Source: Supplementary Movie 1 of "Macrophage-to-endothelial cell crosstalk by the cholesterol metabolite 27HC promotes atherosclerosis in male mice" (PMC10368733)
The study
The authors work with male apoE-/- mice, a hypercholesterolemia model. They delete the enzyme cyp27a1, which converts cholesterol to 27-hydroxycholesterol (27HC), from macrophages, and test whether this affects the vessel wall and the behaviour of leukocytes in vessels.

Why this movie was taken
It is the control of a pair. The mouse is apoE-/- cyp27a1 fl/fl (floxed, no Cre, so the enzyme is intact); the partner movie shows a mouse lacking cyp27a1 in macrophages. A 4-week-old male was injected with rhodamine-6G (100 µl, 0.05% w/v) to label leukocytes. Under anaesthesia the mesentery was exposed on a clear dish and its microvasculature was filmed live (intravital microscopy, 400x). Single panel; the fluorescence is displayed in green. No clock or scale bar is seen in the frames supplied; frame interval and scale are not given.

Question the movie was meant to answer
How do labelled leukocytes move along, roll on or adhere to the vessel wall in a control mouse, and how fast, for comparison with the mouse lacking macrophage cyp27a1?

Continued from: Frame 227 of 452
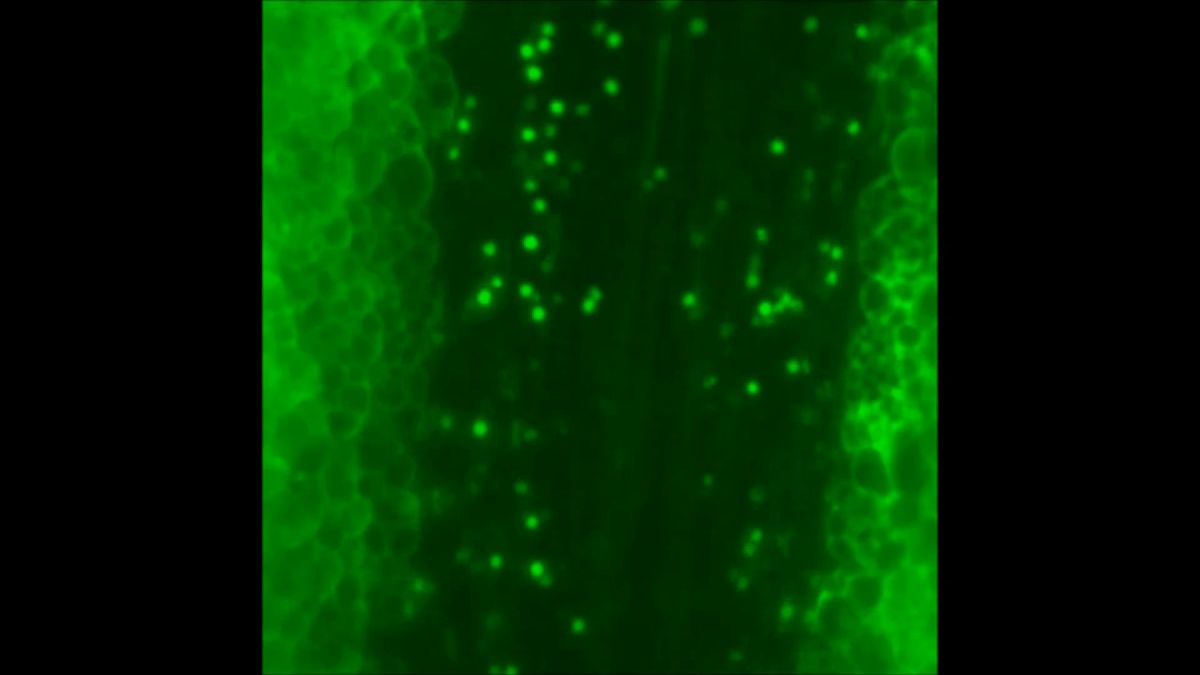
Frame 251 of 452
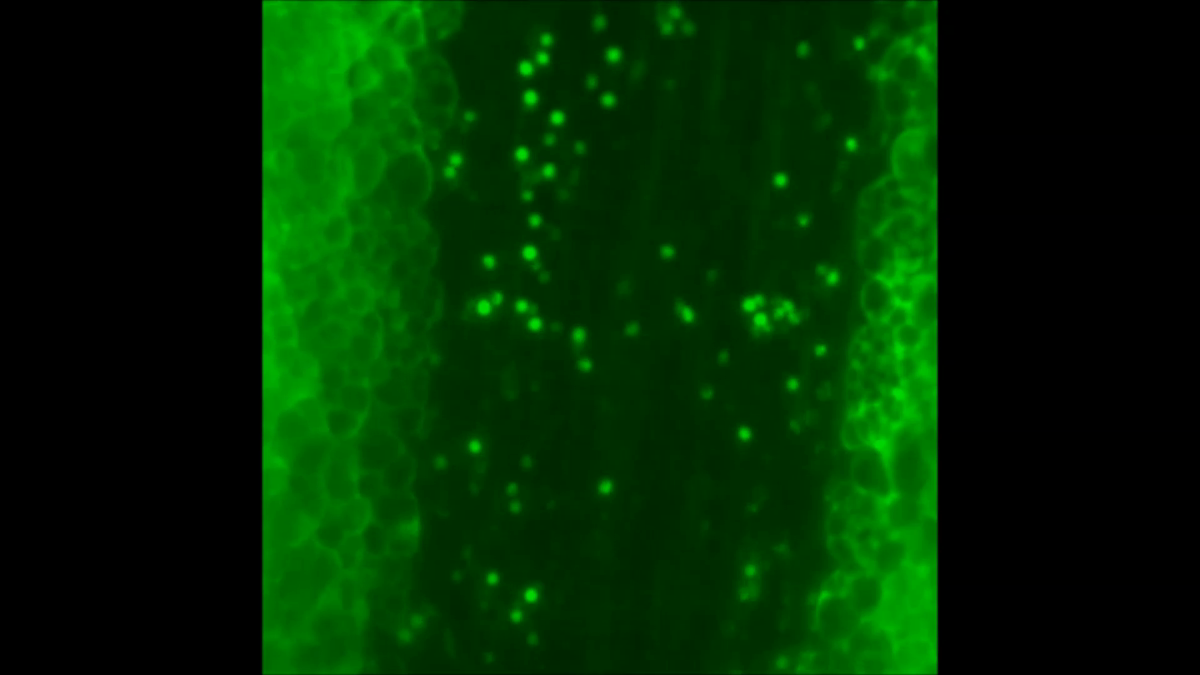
The leukocytes keep rolling, and the slow cluster near the opposite wall is now gaining members. The bright cell that was smeared behind it at frame 227 is compact at its upstream edge by frame 231. Its former neighbour, just upstream, stretches at frame 235 and has joined by frame 239. Both then creep with the cluster, whose older members advance only about half to one diameter. Two fast arrivals slowing at the same spot makes a selectin-rich patch or help from leukocyte contacts somewhat more likely, though catching up with slow cells explains part of it.

The cell that left the cluster's downstream edge in the last note was held again: it creeps until about frame 236, then slips roughly two diameters and creeps once more. Grouping also fails to hold other cells. One of the trio beside the wall slips about four diameters by frame 239, and a mid-vessel pair splits after frame 235 as one cell jumps about two diameters.

Farther downstream in mid-vessel, a compact leukocyte appears at frame 236, after a streak just upstream at frame 233, and creeps, probably newly held, while several more enter together upstream. The slowest cells still advance about half a diameter, so firm arrest remains unseen.

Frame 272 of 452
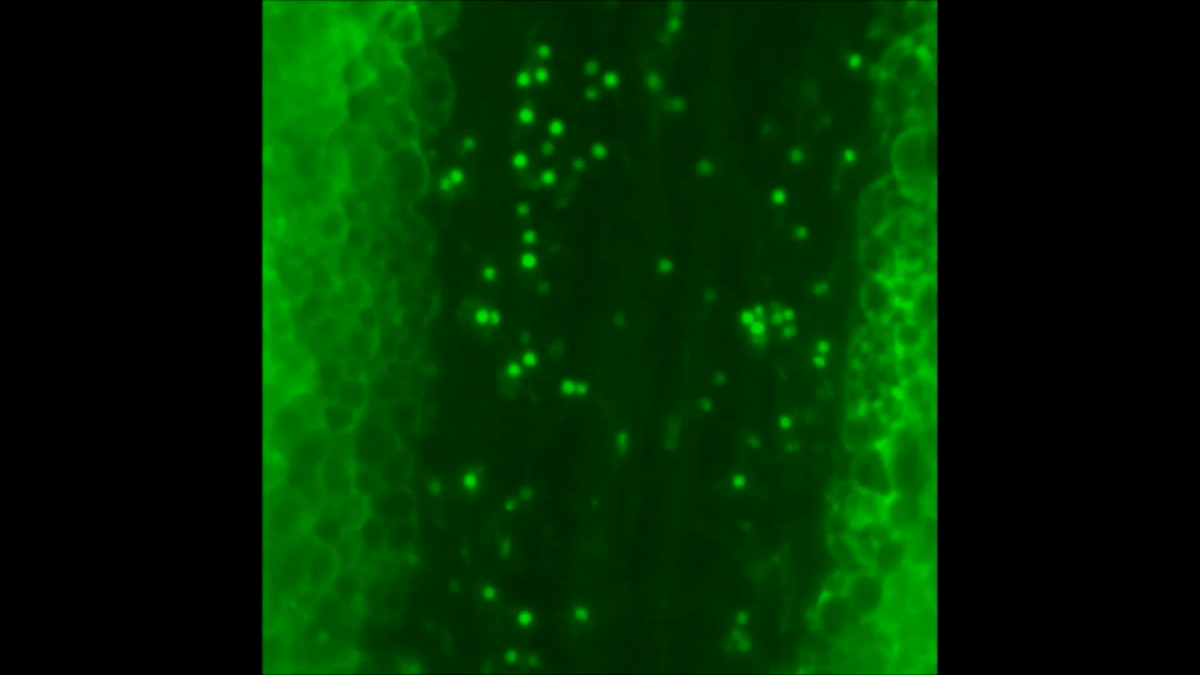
The leukocytes keep rolling, and slips now end both beside neighbours and in isolation. In mid-vessel, an upstream cell draws level with the one ahead by frame 255, and both then creep side by side. Close to the opposite wall, another slips about four diameters and stops just behind a slower leukocyte by frame 261. Contact may help hold such cells, but it is not required: a lone mid-vessel leukocyte streaks at frame 265 and is compact about seven diameters on by frame 269.

Nor does contact fix their order, since in a pair on the denser side the trailing cell lunges at frame 258 and is ahead by frame 265. Upstream, a group that entered together breaks up from frame 261.

Capture is clear where a smeared cell appears mid-vessel at frame 255, then becomes compact and creeps. Another nearby leaves its place after frame 269, with a streak downstream. The slow cluster gains no obvious member, and the slowest cells still advance about half a diameter, so firm arrest remains unseen.

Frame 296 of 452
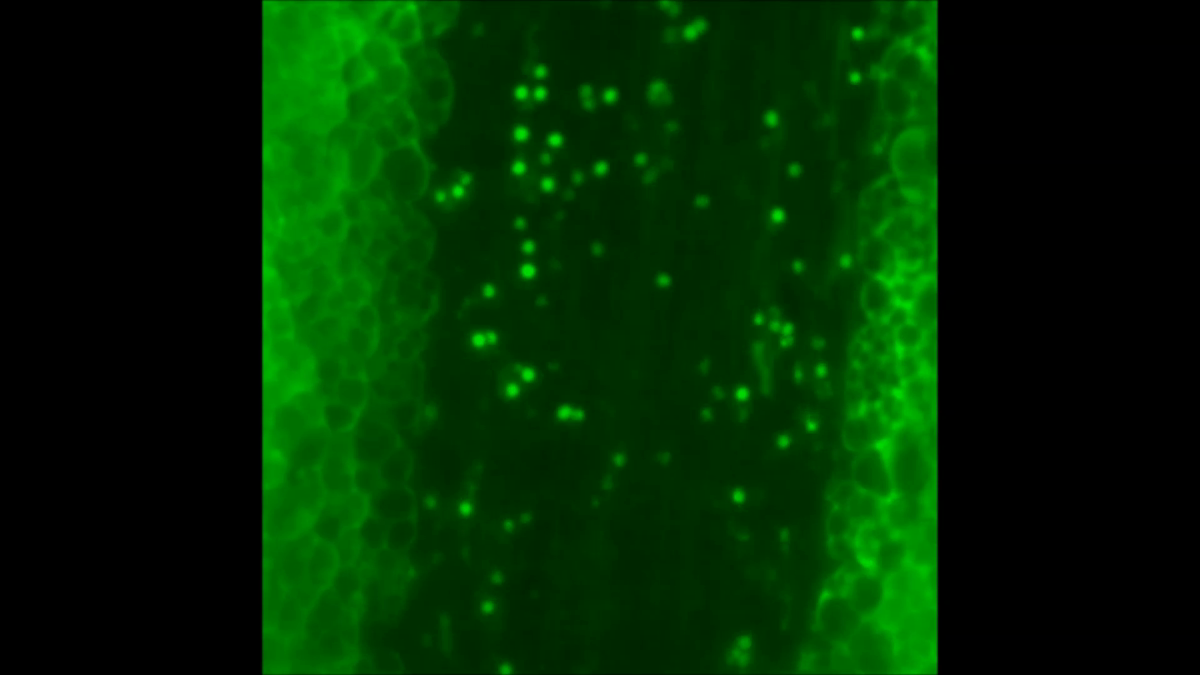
The leukocytes keep rolling, and the slow cluster near the opposite wall now sheds members. One bright cell drops out at frame 284 with a trailing smear, is compact about four diameters downstream by frame 288, and creeps, so it was recaptured. The bright cell left behind holds until frame 292 but is smeared at frame 296, its fate open. The remaining members advance only about half a diameter. If a selectin-rich patch or leukocyte contacts slow cells here, they do not hold them securely.

The mid-vessel leukocyte that had just left its place, with a streak downstream, probably reappears by frame 275: a compact cell lies about eight diameters on, along the same path, and creeps.

Other slips fall between frames 276 and 284: one of a pair beside that wall lands three to four diameters on, and another wall cell also moves ahead before creeping. Slow cells in the denser group keep their pace, again arguing against a general surge.

A dim mid-vessel leukocyte is gone by frame 284, probably released. Upstream, a smeared arrival at frame 284 is compact by frame 288 and creeps, consistent with fresh capture. Firm arrest remains unseen.

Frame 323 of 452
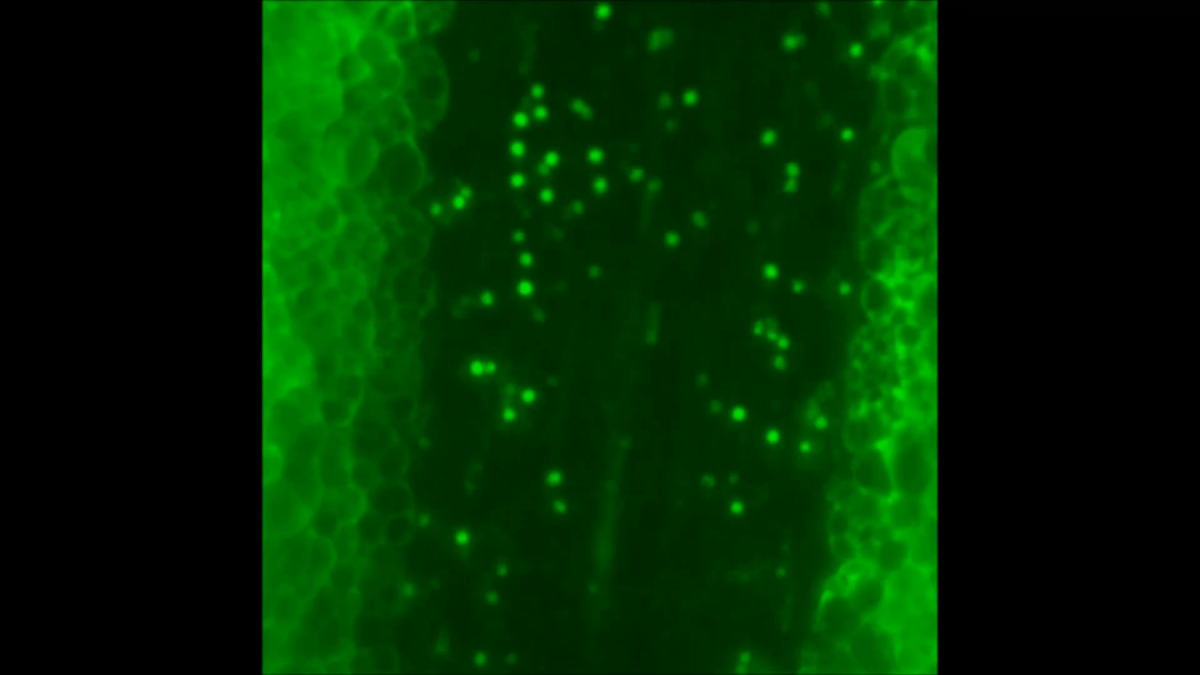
The leukocytes keep rolling, and the bright cell left smeared at the slow cluster in the last note was recaptured: by frame 301 it is compact a few diameters downstream, and it then creeps on. The rest of the cluster advances only about half a diameter.

Pairs now part and re-form. In one on the denser side, the dimmer cell slips four to five diameters between frames 301 and 314, then creeps; its partner lunges after frame 319 and closes most of the gap. In another, the brighter cell jumps ahead at frame 305 and the dimmer one is level again by frame 323. Independent slips can thus pair cells again without adhesion between them.

Mid-vessel, a dim leukocyte appears at frame 305 and creeps, probably newly captured, but it leaves its place at frame 320 and its brighter neighbour by frame 323, with one smear just downstream. A shared disturbance, perhaps a collision with a passing cell, or chance could explain losses so close in time. Others continue to creep, and firm arrest remains unseen.

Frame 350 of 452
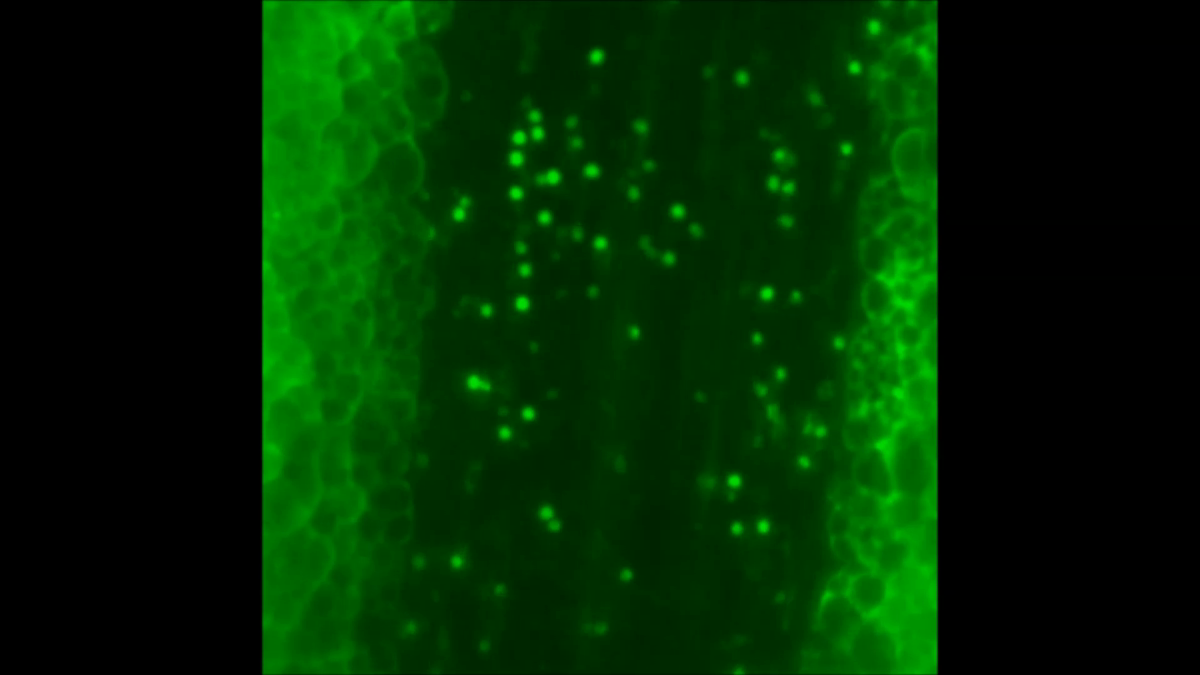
The leukocytes keep rolling, and two neighbours near the opposite wall now slip together. Both creep until frame 337; by frame 341 they are three to four diameters downstream, stopped around a slower leukocyte that has only crept. Because that cell and others close by keep their pace, a local disturbance, such as a passing cell, or chance fits better than a flow surge.

The slow cluster beside them loosens instead: its leader slips ahead by frame 337 and others follow, while its rearmost cell advances under one diameter. Whatever slowed these cells here does not bind them into a unit.

In mid-vessel, a bright leukocyte streaks at frame 327 and is compact about five diameters on by frame 332, just behind a creeping pair. Smears at frames 323–327 give way to compact, creeping cells downstream, so a leukocyte reported leaving in the last note may have been recaptured.

A smeared upstream arrival at frame 341 rounds up and creeps. Firm arrest remains unseen.

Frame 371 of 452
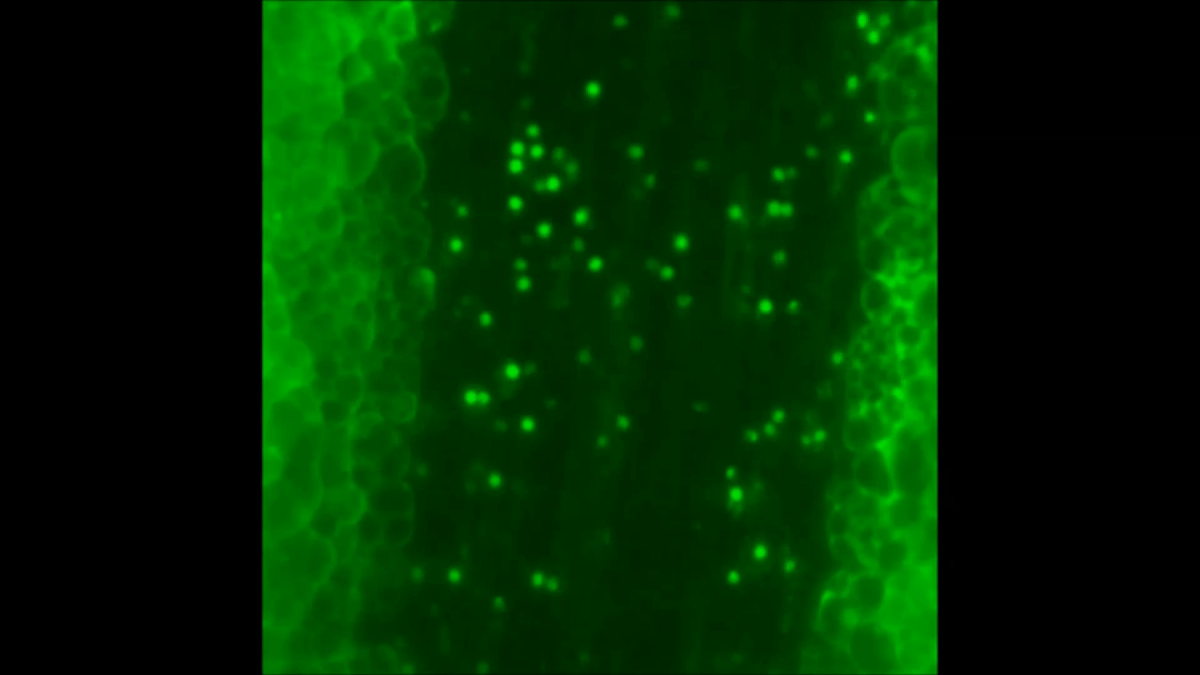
The leukocytes keep rolling, but mid-vessel bonds now fail in a burst. Between frames 361 and 371, several cells there slip two to four diameters and others edge faster, while slow cells in the denser group and near the opposite wall keep their pace. A brief local disturbance of flow, or collisions with passing cells, therefore looks somewhat likelier than separate chance failures. One mid-vessel leukocyte smears at frame 364 and leaves a long streak; a smear six diameters on at frame 371 may be the same cell, not yet clearly recaptured.

Elsewhere, a bright leukocyte on the denser side lengthens at frame 357, keeps sliding and rounds up about four diameters on, another gradual slip. Near the opposite wall, one cell lands beside a slow group by frame 364, then passes it to stop behind a brighter leukocyte by frame 371, so joining a group does not hold it. The slowest cells advance about half a diameter; firm arrest remains unseen.

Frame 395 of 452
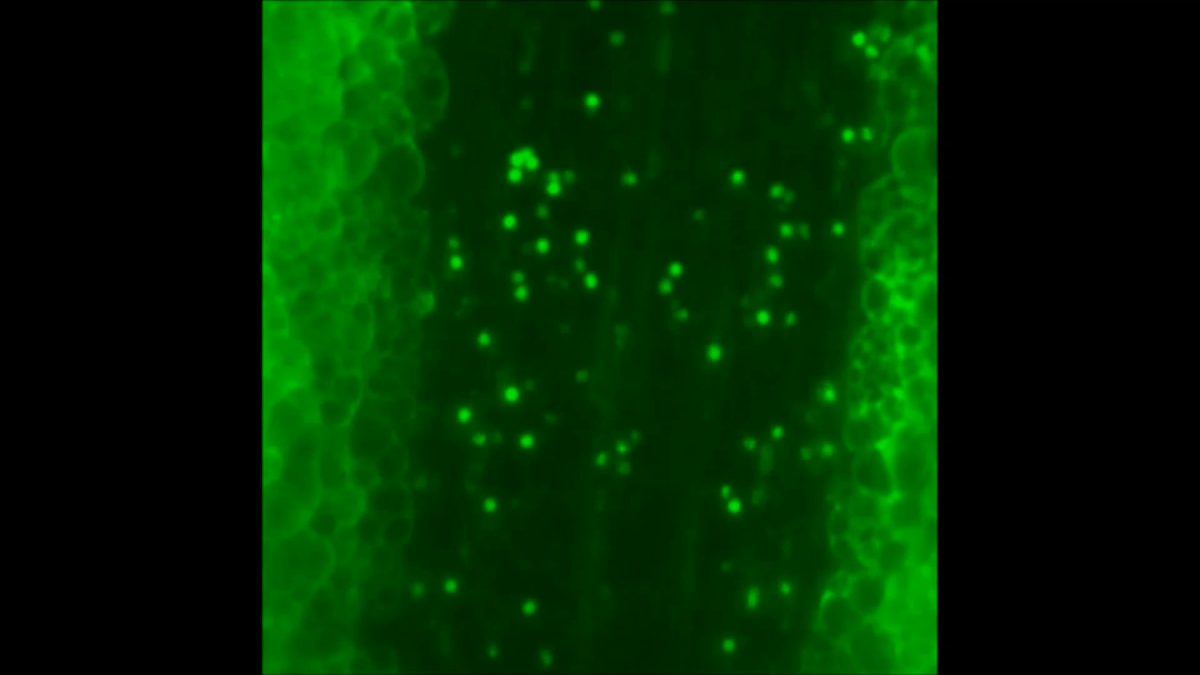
The leukocytes keep rolling, and several weakly held ones slip close together across the lumen between frames 379 and 383. Mid-vessel, a bright cell leaves a long streak, stops about six diameters downstream and then creeps. One of a touching pair on the denser side slips about two diameters, and a cell beside the opposite wall about three. Earlier notes used the steady pace of slow neighbours against a general flow surge; that is not decisive, because cells with many tethers could withstand a brief surge that dislodges weakly held ones. Chance also remains possible.

Upstream on the denser side, a trailing leukocyte closes on three slower ones, and they form a tight cluster of four by about frame 386, which catching up can explain. Near the opposite wall, one cell draws level with another by frame 375, and they creep on together.

Upstream, a leukocyte streaks at frames 389–392, is already compact at the end of its streak by frame 392, and is holding there at frame 395, so it is probably freshly captured. The smear left open at frame 371 stays unresolved. The slowest cells advance only a third to a half of a diameter; firm arrest remains unseen.

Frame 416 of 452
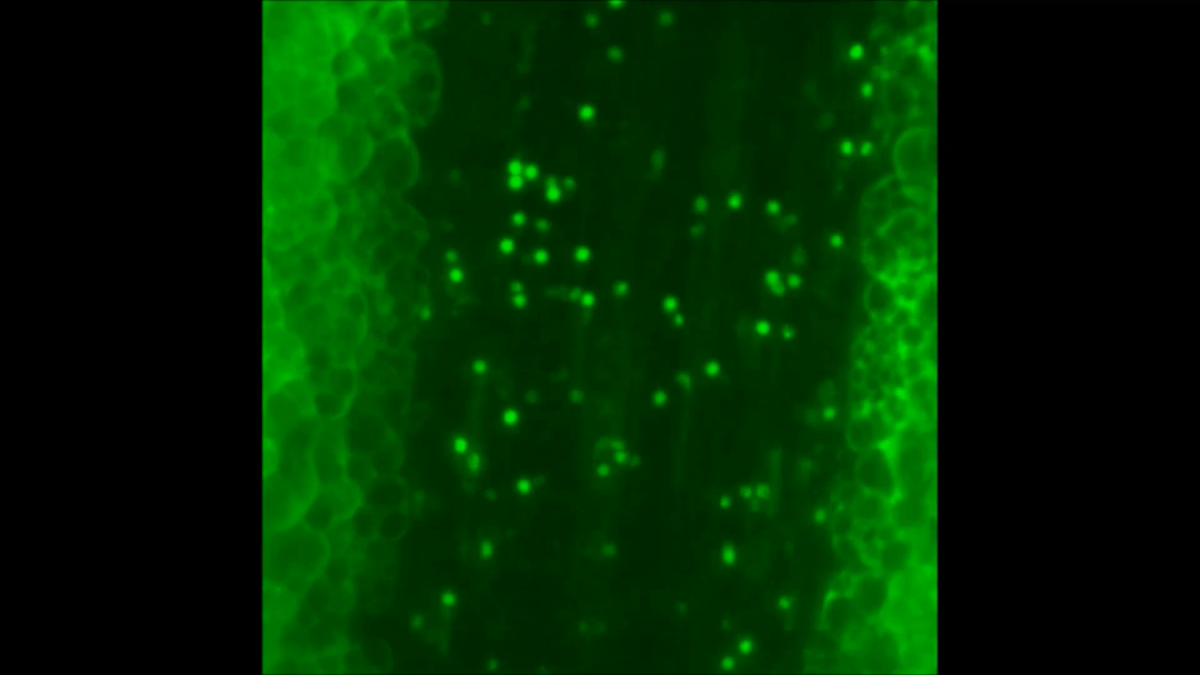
The leukocytes keep rolling, and the cluster of four has already lost a member. It holds through frame 409; by frame 413 one cell is compact about three diameters downstream, then creeps. The group therefore gave no lasting hold, in keeping with crowding rather than firm adhesion between cells.

In mid-vessel, the trailing cell of a pair stretches at frame 399 and draws level with a dim leukocyte by frame 402. Both then smear side by side, and by frame 410 both are held again: the brighter about six diameters from its start, the dim one only about three from its own. A passing contact may have dislodged the dim cell, though a local flow disturbance could explain both; either way, recapture came separately. Another dim mid-vessel cell slips about seven diameters and is held again by frame 416.

A smear upstream at frame 409 becomes a compact, creeping leukocyte by frame 413, consistent with fresh capture. The slowest followed cell advances steadily by only about a third of a diameter: nearly stationary, but still short of firm arrest.

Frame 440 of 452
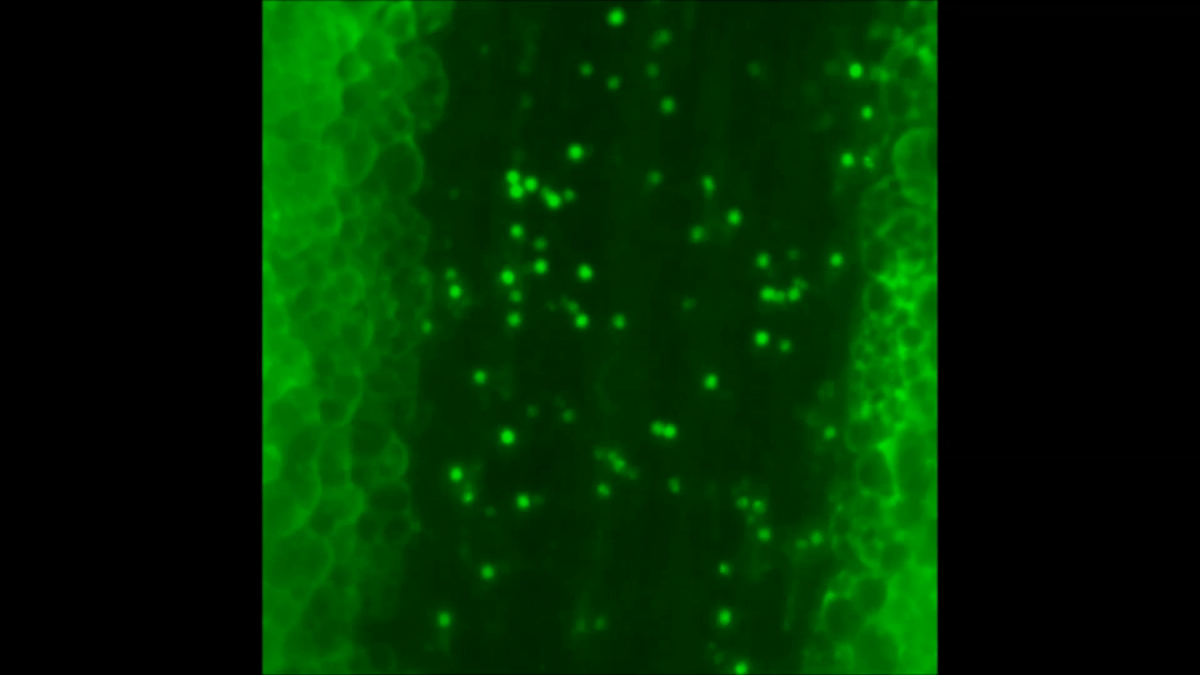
The leukocytes keep rolling, and a touching mid-vessel pair has come loose together. Both cells have left their place by frame 420, where a smear remains; by frame 428 a bright cell, probably one of them, is compact about six diameters on, beside a slower leukocyte, and the two creep on side by side. The dimmer partner's fate is uncertain, since another dim cell nearby also leaves after frame 424 and only one compact candidate appears downstream by frame 432. Shared loss suggests a common disturbance, perhaps a passing cell, though one slipping cell could have pushed the other.

Near the opposite wall, one leukocyte smears at frame 432 and is held about three diameters on by frame 436, next to the slow cluster; another slips about four diameters. On the denser side, a bright cell instead speeds up without a jump from frame 424, closing on slower ones.

A streak at frame 416 becomes a compact, creeping leukocyte by frame 420, consistent with fresh capture. The slowest cells still advance about half a diameter, so firm arrest remains unseen.

